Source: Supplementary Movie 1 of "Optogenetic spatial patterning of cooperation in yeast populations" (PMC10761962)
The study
The authors put the invertase gene SUC2, whose product splits sucrose into glucose and fructose outside the cell, under a blue-light-inducible promoter (EL222/pC120) in budding yeast, and use patterned light to choose which cells are induced to make it.

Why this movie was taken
It is a first small-scale test of the OptoSuc2 strain (yPH_536). Cells form a monolayer in a chamber of about 400 x 400 µm, 3.5 µm high, perfused through two large channels at its sides. They were grown in glucose, starved for 1 h, then switched to 1% sucrose. The blue rectangle marks the area lit at 460 nm for 200 ms every 6 min. Both panels show the same bright-field time-lapse. Left: arrows are cell displacement from particle image velocimetry (upper colour scale, 0-16 µm/h). Right: coloured squares are the divergence of that vector field, a proxy for local growth rate (lower scale, 0-0.08 per h; negative values not displayed). One image every 6 min; printed clock in h:min, 00:00 to 08:54. Scale bar 50 µm.

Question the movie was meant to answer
When only one patch is illuminated, do cells move and grow, where in the chamber, and when?

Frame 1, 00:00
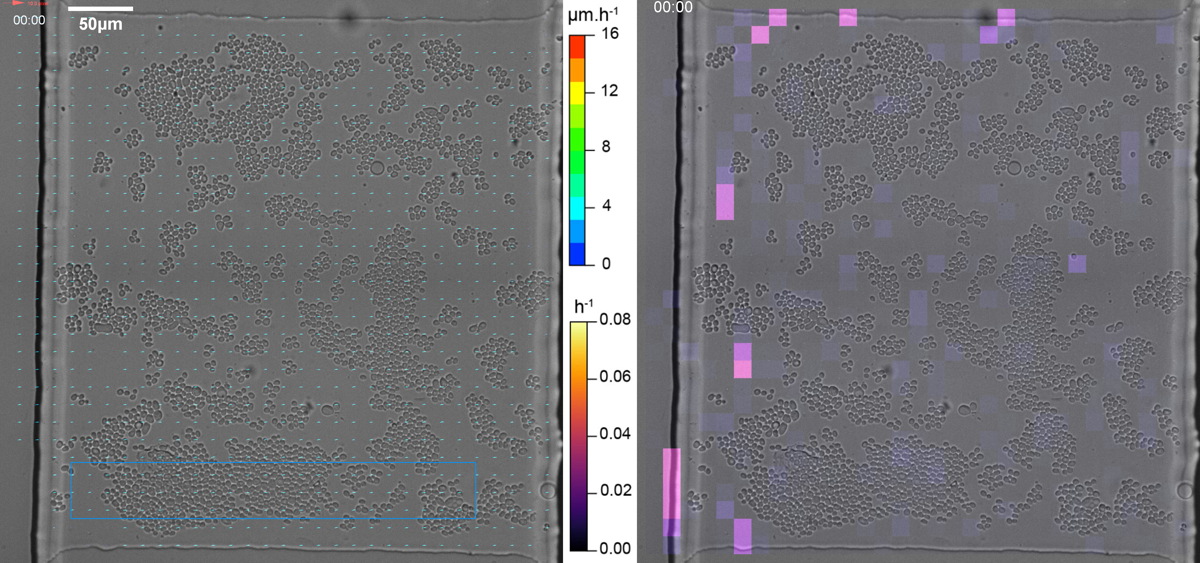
These yeast cells are confined to a monolayer, so a growing cell must enlarge and bud sideways, pushing its neighbours. Yeast use sucrose mainly through invertase, which is secreted to the periplasm and cell wall and splits the sugar outside the membrane. From other work, about 99% of the glucose and fructose escapes before the producer imports it, so invertase is a shared good (PMC10846273). In this strain, blue light should make EL222 dimerise, bind pC120 and switch on SUC2. Cells in the dark carry the same construct but should make little enzyme, so their growth would depend on leaky expression or on hexose diffusing from lit neighbours before the perfused channels carry it off. The test is whether growth stays in the lit strip or spreads beyond it.

For now the population is at rest. A dense, close-packed patch fills much of the lit strip, while islands and small clumps lie elsewhere with bare gaps between them. Small displacement arrows of about 4 µm/h all point the same way, over empty medium as well as cells, so the whole chamber is drifting and the cells are not. Divergence over the cells is near zero, and its strongest squares lie on chamber walls or cell-free medium, so they are tracking noise. Small buds are visible, but one frame cannot show whether they are growing; many probably date from the glucose phase, before starvation.

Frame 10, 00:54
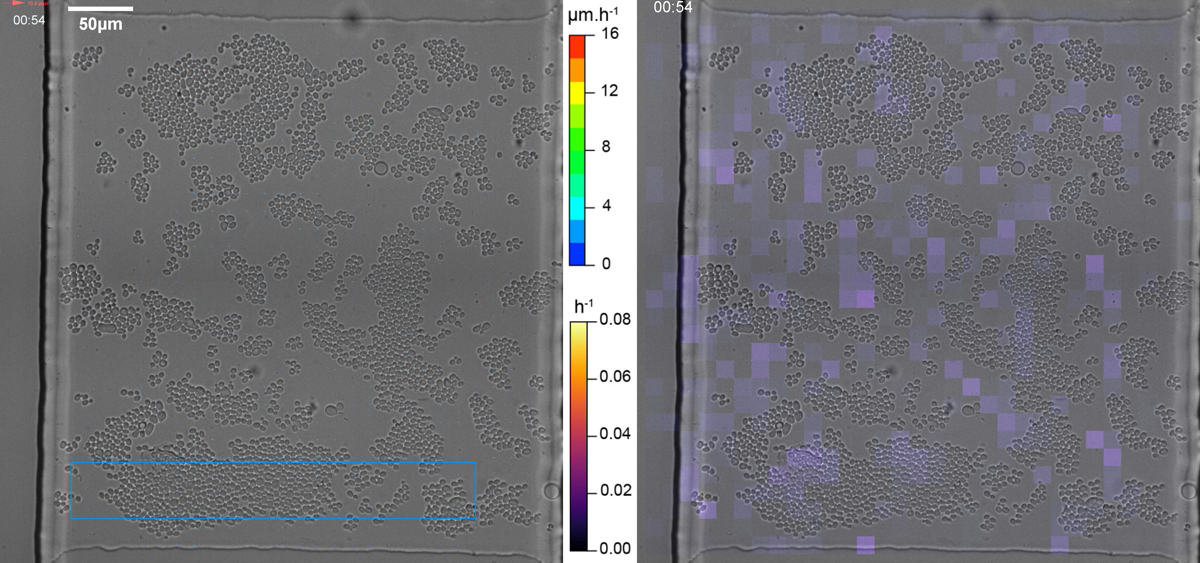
The population is still largely in its lag: cells keep their places, clump outlines and gaps, and once chamber drift is removed almost none move faster than 1-2 µm/h, in the lit strip or the dark. A few small buds do appear or enlarge, including one in a small unlit clump roughly 230 µm from the strip, probably by finishing cycles begun on glucose or by spending reserves. EL222 itself probably responds to each pulse within seconds to minutes. However, starved cells must still transcribe and translate SUC2, secrete the invertase, and build up hexose against diffusion and washout by perfusion. They must then take up that sugar and restart growth, so a quiet first hour is what this chain predicts.

Divergence is now slightly stronger over two contiguous parts of the dense patch in and bordering the lit strip, which could be the first swelling there. Similar weak values cover an unlit island and even cell-free medium, so this does not yet show light-dependent growth. The map refreshed only once, around the half hour, so it does not show a gradual rise. Dark clumps barely change, so any leaky invertase supports little growth so far.

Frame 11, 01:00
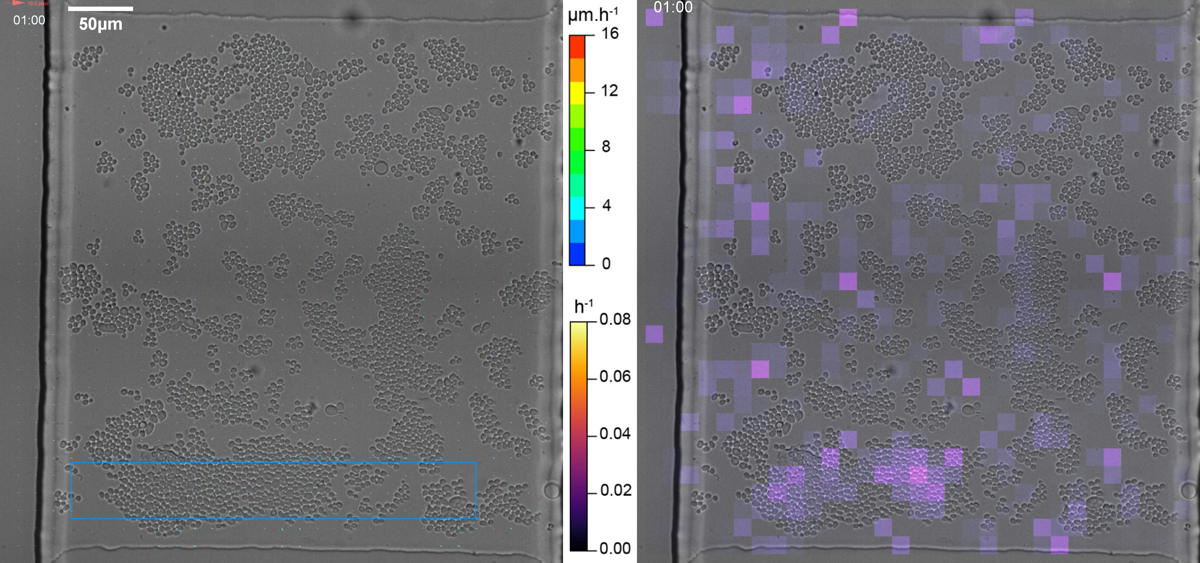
The lit patch is probably leaving its lag. Divergence has strengthened over adjoining parts of the dense patch, in the strip and along its inner border, peaking at very roughly 0.03 per hour. The large unlit island at the far end, also densely packed, stays weak. That contrast makes swelling of induced cells more plausible than at 00:54, although isolated squares nearly as strong still lie over empty medium.

The cells themselves keep their places over these six minutes and show no clear new buds. Starved cells probably enlarge first, as invertase begins to supply hexose. Tight packing may help, since sugar escaping one producer can reach another before washing out, but local growth could also reflect light alone. The map refreshes every half hour, and the very first frame already carried one, so each map describes the half hour that follows. This step therefore belongs to the time from 01:00 onward and cannot be timed to a single frame.

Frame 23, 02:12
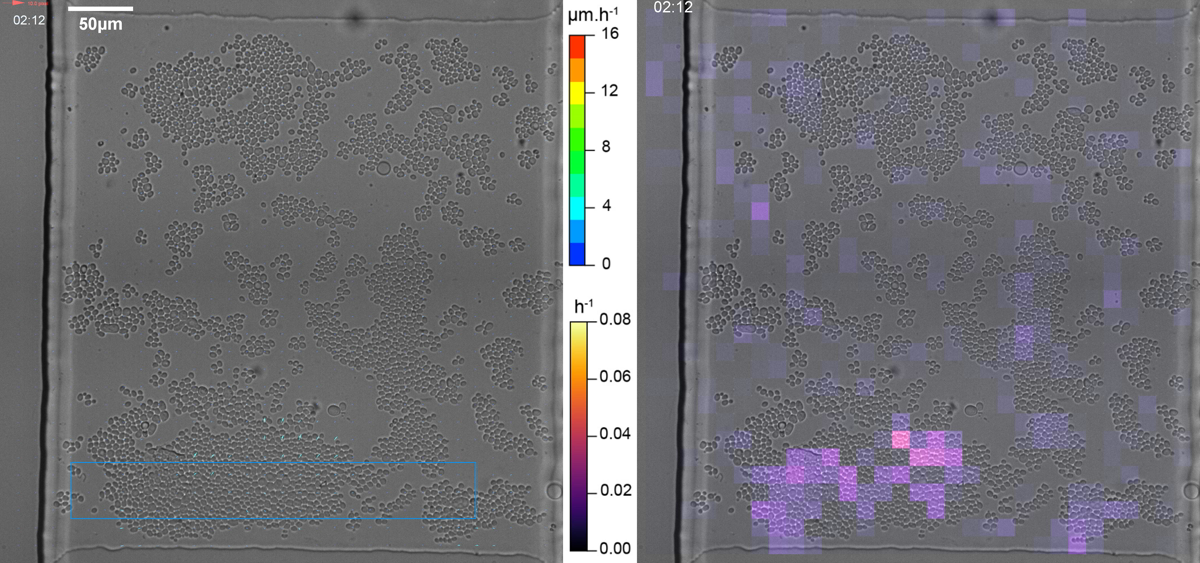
The cells in and beside the lit strip have now left their lag and begun to push on one another, which strengthens the tentative reading at 01:00. By 01:30 divergence covers the dense patch as two broad, connected zones, and it persists in the next map, while the scattered signal over empty medium fades. Cells at the patch's inner margin move outward, at roughly 4 µm/h by the arrows and up to 6-10 µm/h when followed directly, because small expansions in the packed cells behind add up there.

The area covered by cells in this patch grows by about 12-13% per hour, a doubling in 5-6 h. That is several times what the mapped peak of about 0.04 per hour implies, so the map underreads true growth, though the rate is still modest and probably sugar-limited. Over the same 72 min the far, densely packed dark island gains only about 3% and the middle cluster about 5%, so packing alone is not enough.

The strongest mapped squares lie just outside the lit border, but the expansion itself peaks inside the strip or right at its edge. Growth there could reflect leaked hexose, stray light or lit cells being pushed outward.

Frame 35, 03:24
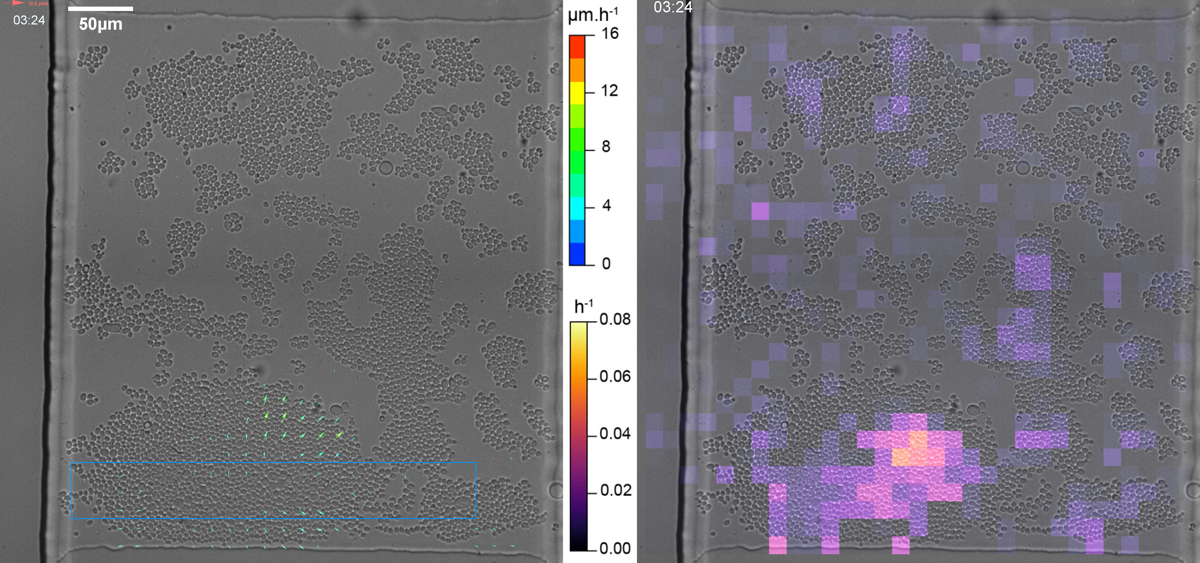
The cells around the lit strip keep expanding as one body, with area in and beside the strip growing about 15% per hour, a doubling in 4-5 h and only slightly faster than before. What changes most is reach: internal gaps have filled, so each cell's growth is now passed on to its neighbours. By 03:00 mapped divergence has merged into one broad focus, rising from about 0.04 to nearly 0.06 per hour. The dense patch bulges into the unlit gap, absorbing small clumps at its inner margin, where cells move at about 8 µm/h by the arrows and 12-15 when followed directly. Weaker movement appears toward the chamber wall on its other side.

The growth peak straddles the lit border. Shared hexose may feed cells just outside, but some of them have probably been pushed out of the light. The focus is also near mid-chamber, far from both side channels. There sugar should wash out least, whereas lit cells nearer the channels expand less.

Unlit cells are growing too, more slowly. The middle cluster gains about 8% in these 72 min and the far, dense island about 7%, adding small cells as its internal gap shrinks. That is roughly a third of the lit patch's rate, so light or nearby producers clearly help, but darkness does not stop growth.

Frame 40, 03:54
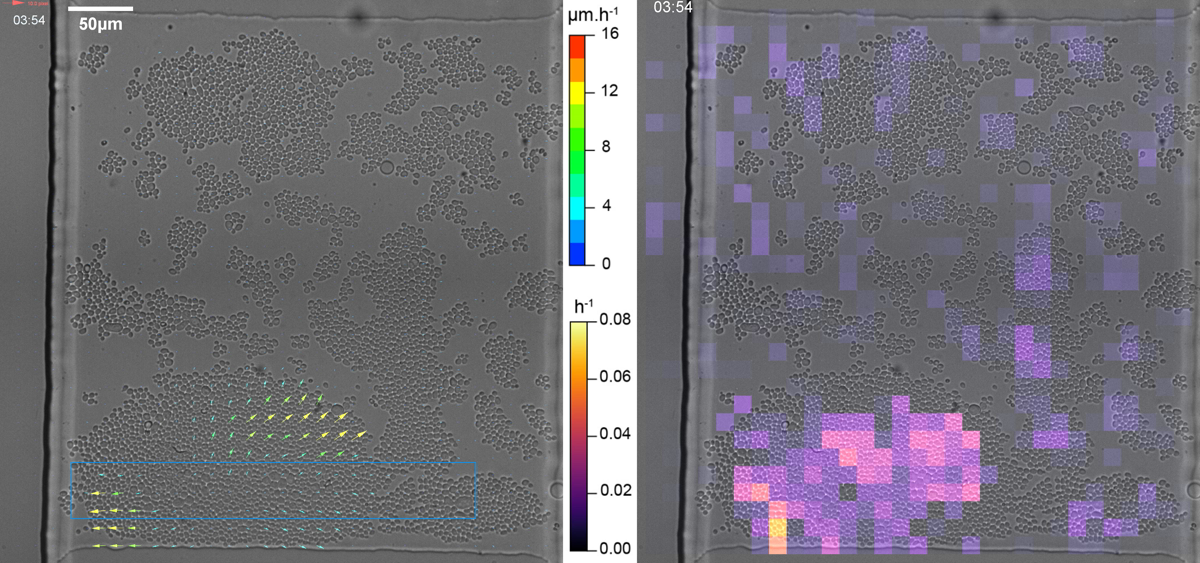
The growing population has broadened from one focus into an expanding sheet that pushes two ways. Divergence now covers most of the dense patch, inside the strip and beyond its inner border. Cells at the inner margin move farther into the unlit gap, and those at one end of the strip now stream toward the side channel, both mapped at roughly 10-12 µm/h and reaching 15-20 when followed directly. Cells between these streams barely move, as expected when growth on all sides cancels there and adds up outward. The nearby chamber wall probably diverts some of this push toward the channel.

The highest divergence now sits near that channel end, which weakens my 03:24 argument that washout limits growth there. It is only a square or two, however, so it may partly mark where the sliding begins. The way speed climbs across the strip implies expansion of about 0.15-0.2 per hour, in line with the area the patch has been gaining.

The middle unlit cluster keeps its weak divergence, making sugar leakage to it more plausible. The far island stays near baseline on the map, yet it gains about 3% in area over this half hour as new cells close in on its central gap, so slow growth occurs there too.

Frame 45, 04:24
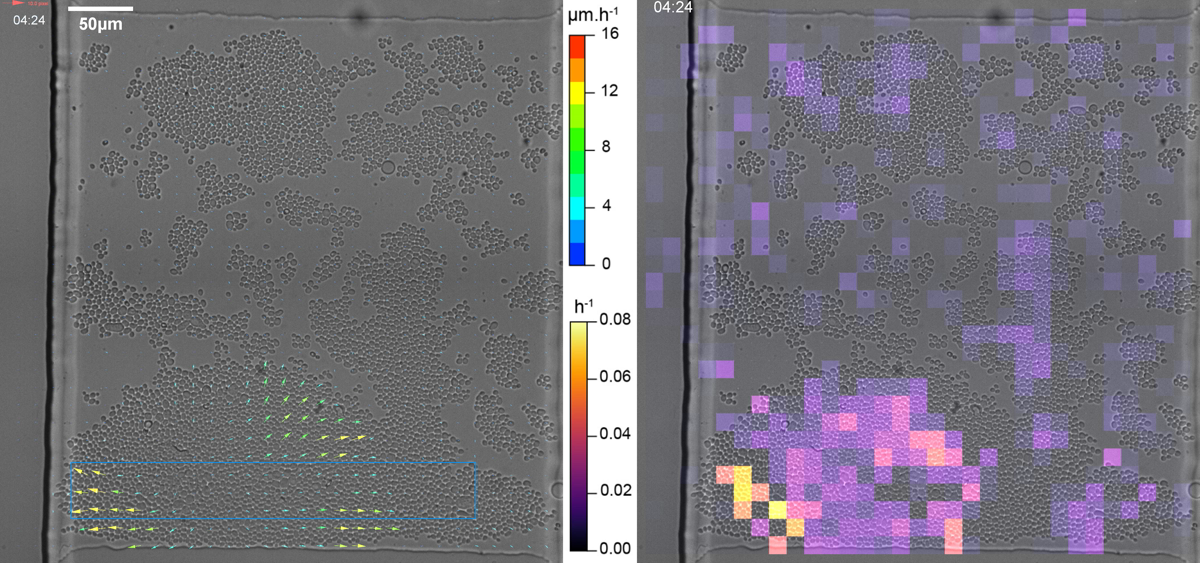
The expanding sheet now pushes along the chamber as well as across it. A new stream of cells runs away from the first, along the end wall toward the strip's other end, while the channel-bound stream broadens to the strip's edge. Both reach roughly 12 µm/h, with cells between them nearly still. This opposed pair supports the idea that the wall blocks outward growth and turns it sideways. The inner margin fans into the unlit gap more slowly, perhaps because part of the push now escapes along the wall.

The two streams separate at about 0.1 per hour over some 200 µm, again suggesting faster growth than the mapped values imply. The channel-end peak, near 0.08, borders squares with no positive divergence, so it probably reflects cells sliding past slower neighbours more than a growth hotspot.

The middle unlit cluster's divergence is more continuous but still weak, consistent with limited sugar leakage. The far island shows only patchy, weak values, but its cells are multiplying: its area rises about 3% in half an hour and the hole at its centre has almost closed. New cells there fill internal space first, so its outline lags behind its growth.

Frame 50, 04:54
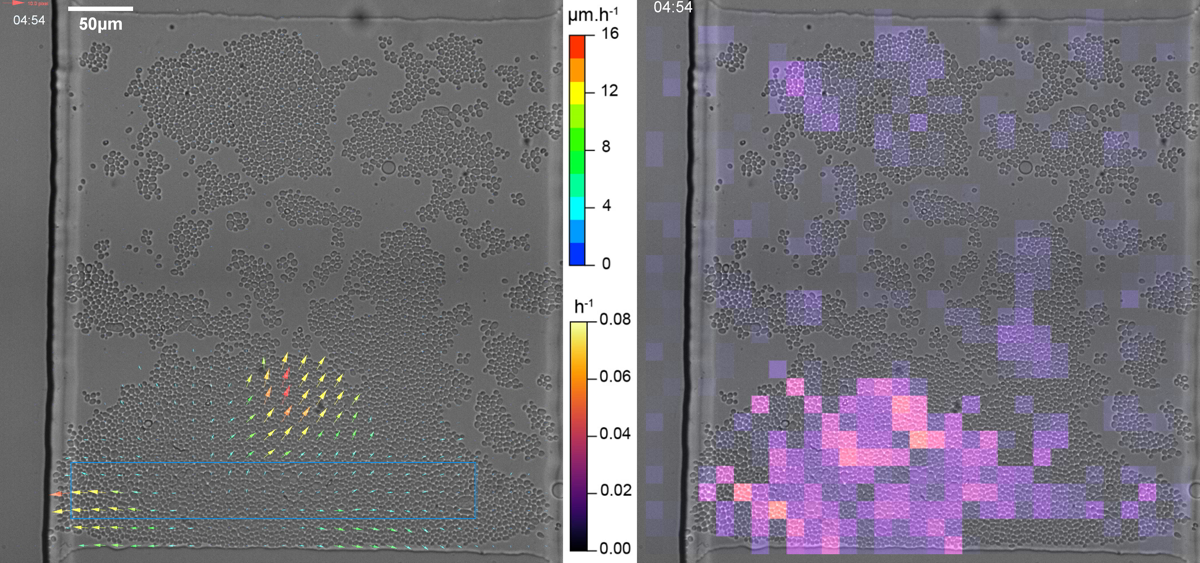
The sheet now sends most of its growth pressure inward, into the unlit gap, where the cells have open space. Inner-margin cells fan outward at roughly 12-15 µm/h, up from about 4-10, while the stream along the end wall slows to about 6-8. I suggested at 04:24 that escape along the wall was relieving the inner margin, but that was at most temporary. Packed neighbours at the strip's other end probably resist more now. The channel-bound stream remains fast at the chamber mouth, where cells may be pushed out.

Growth also looks more even. Weak divergence now runs along the strip toward its other end, so induced cells there are probably joining in. The channel-end peak has fallen from about 0.08 to 0.05 per hour, supporting sliding as its cause. The strongest values lie beyond the lit border, as shared hexose would predict, though many of those cells were probably in the light before the sheet carried them out.

The middle cluster's divergence is strongest on the side nearest the sheet. The far island gains another 3-4% in area over this half hour, so slow growth in the dark is real there; leaky invertase and dilute hexose both remain possible sources.

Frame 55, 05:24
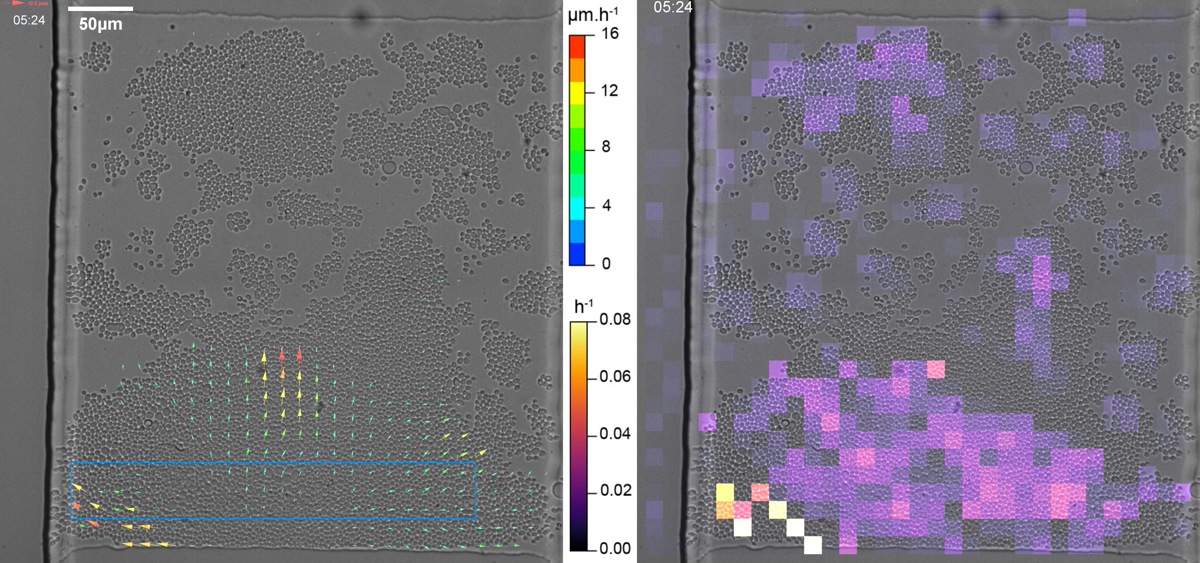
Growth has now spread along nearly the whole lit strip, as I suspected at 04:54. Divergence of about 0.03-0.045 per hour covers the strip's slower end, where cells fan past the lit border at up to roughly 12 µm/h and drift toward the other side channel, the one the strip stops short of. Those cells probably started with too few producing neighbours to retain much hexose, and are catching up as the sheet packs around them. Apart from the channel mouth, the strongest growth is no longer consistently beyond the border, so that pattern is weaker evidence for sharing than I implied.

The inner focus has eased to about 0.03 per hour, yet its front still advances at 12-16 µm/h because growth behind it adds up. Off-scale squares at the first channel's mouth border cells with no arrows, probably where cells leave too fast to track.

The middle cluster and far island both show firmer divergence. The island's area grows by about 5% in this half hour as it adds cells inside and widens toward neighbouring clumps. Its distance favours leaky invertase, although hexose diffuses across such a chamber within minutes, so a dilute supply from the strip is not excluded.

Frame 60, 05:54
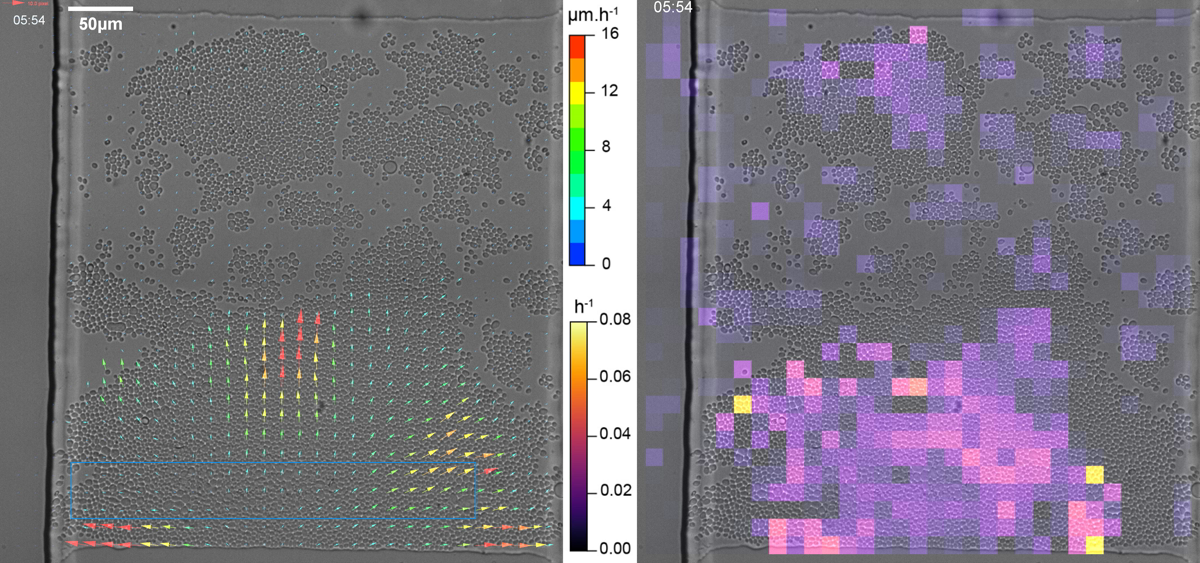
The growing sheet now pushes out on every side open to it. Divergence of about 0.03-0.045 per hour links the lit strip to unlit cells well beyond its border, so growth extends far past the induced zone, consistent with shared hexose. Some of those cells may instead carry invertase made while they were in the light. Along the end wall, cells stream toward both side channels at about 12-16 µm/h, and the slower end now matches the first. The off-scale squares at the channel mouth have gone, which fits a tracking failure better than growth.

The inner front also reaches 16 µm/h, the top of the arrow scale, and is pressing into the middle clusters, closing gaps. Cells just ahead of it show little positive divergence, probably because compaction cancels their expansion, so blank squares there need not mean no growth.

The far island keeps divergence of about 0.02-0.04 per hour, shows the first faint arrows and gains about 4% in area over this half hour, before the front is near it. The growth is therefore its own, fed by leaky invertase or distant sugar.

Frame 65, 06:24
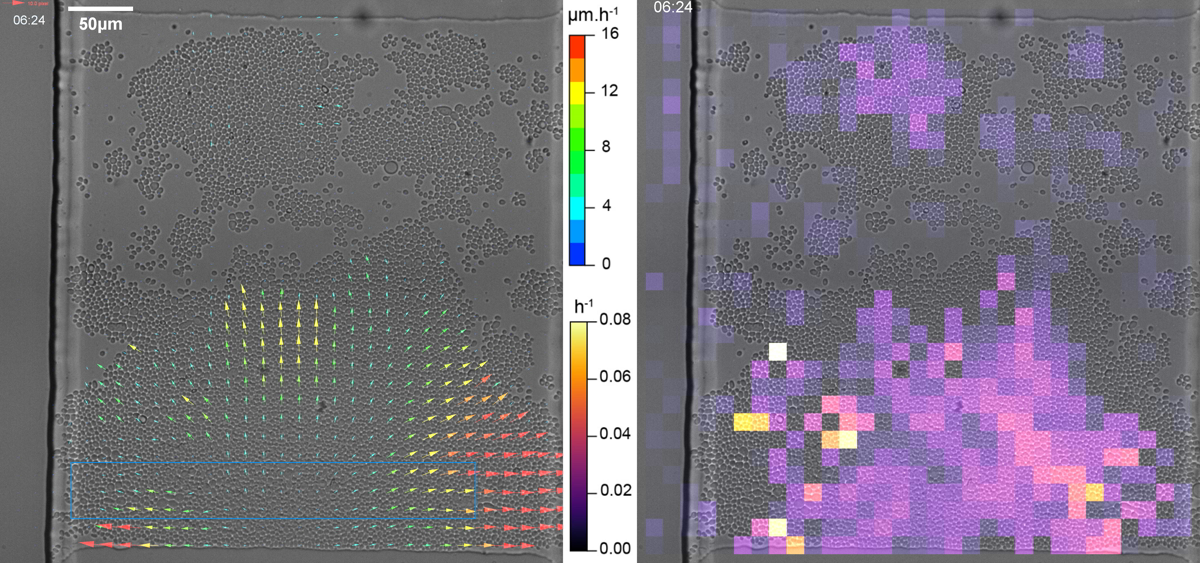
The sheet is now discharging cells broadly into the side channel at the end where the lit strip stops short of it. At 05:54 the fastest outflow there hugged the end wall. It now spans the strip's full width and extends into unlit cells, at the scale's limit of 16 µm/h; followed directly, cells there reach well over 20. The channel offers an open exit, so cells pushed from behind probably accelerate toward it. A divergence band of about 0.04-0.06 per hour runs from mid-sheet toward this exit, probably reflecting growth plus some loosening as cells leave.

The inner front still gains ground and has merged with parts of the middle clusters, but its peak speed has eased from 16 to about 12 µm/h. Those clusters probably resist it, and the exit may divert some push. At the opposite end, near-white squares lie among sparse, uneven arrows, probably tracking failure again rather than growth.

The far island's divergence is now concentrated in its packed core, and its area grows nearly 5% in half an hour. New cells have filled its interior, joined it to a small clump beside it and nearly closed the gap to the next island. This is roughly half the sheet's growth rate, reached without contact with it.

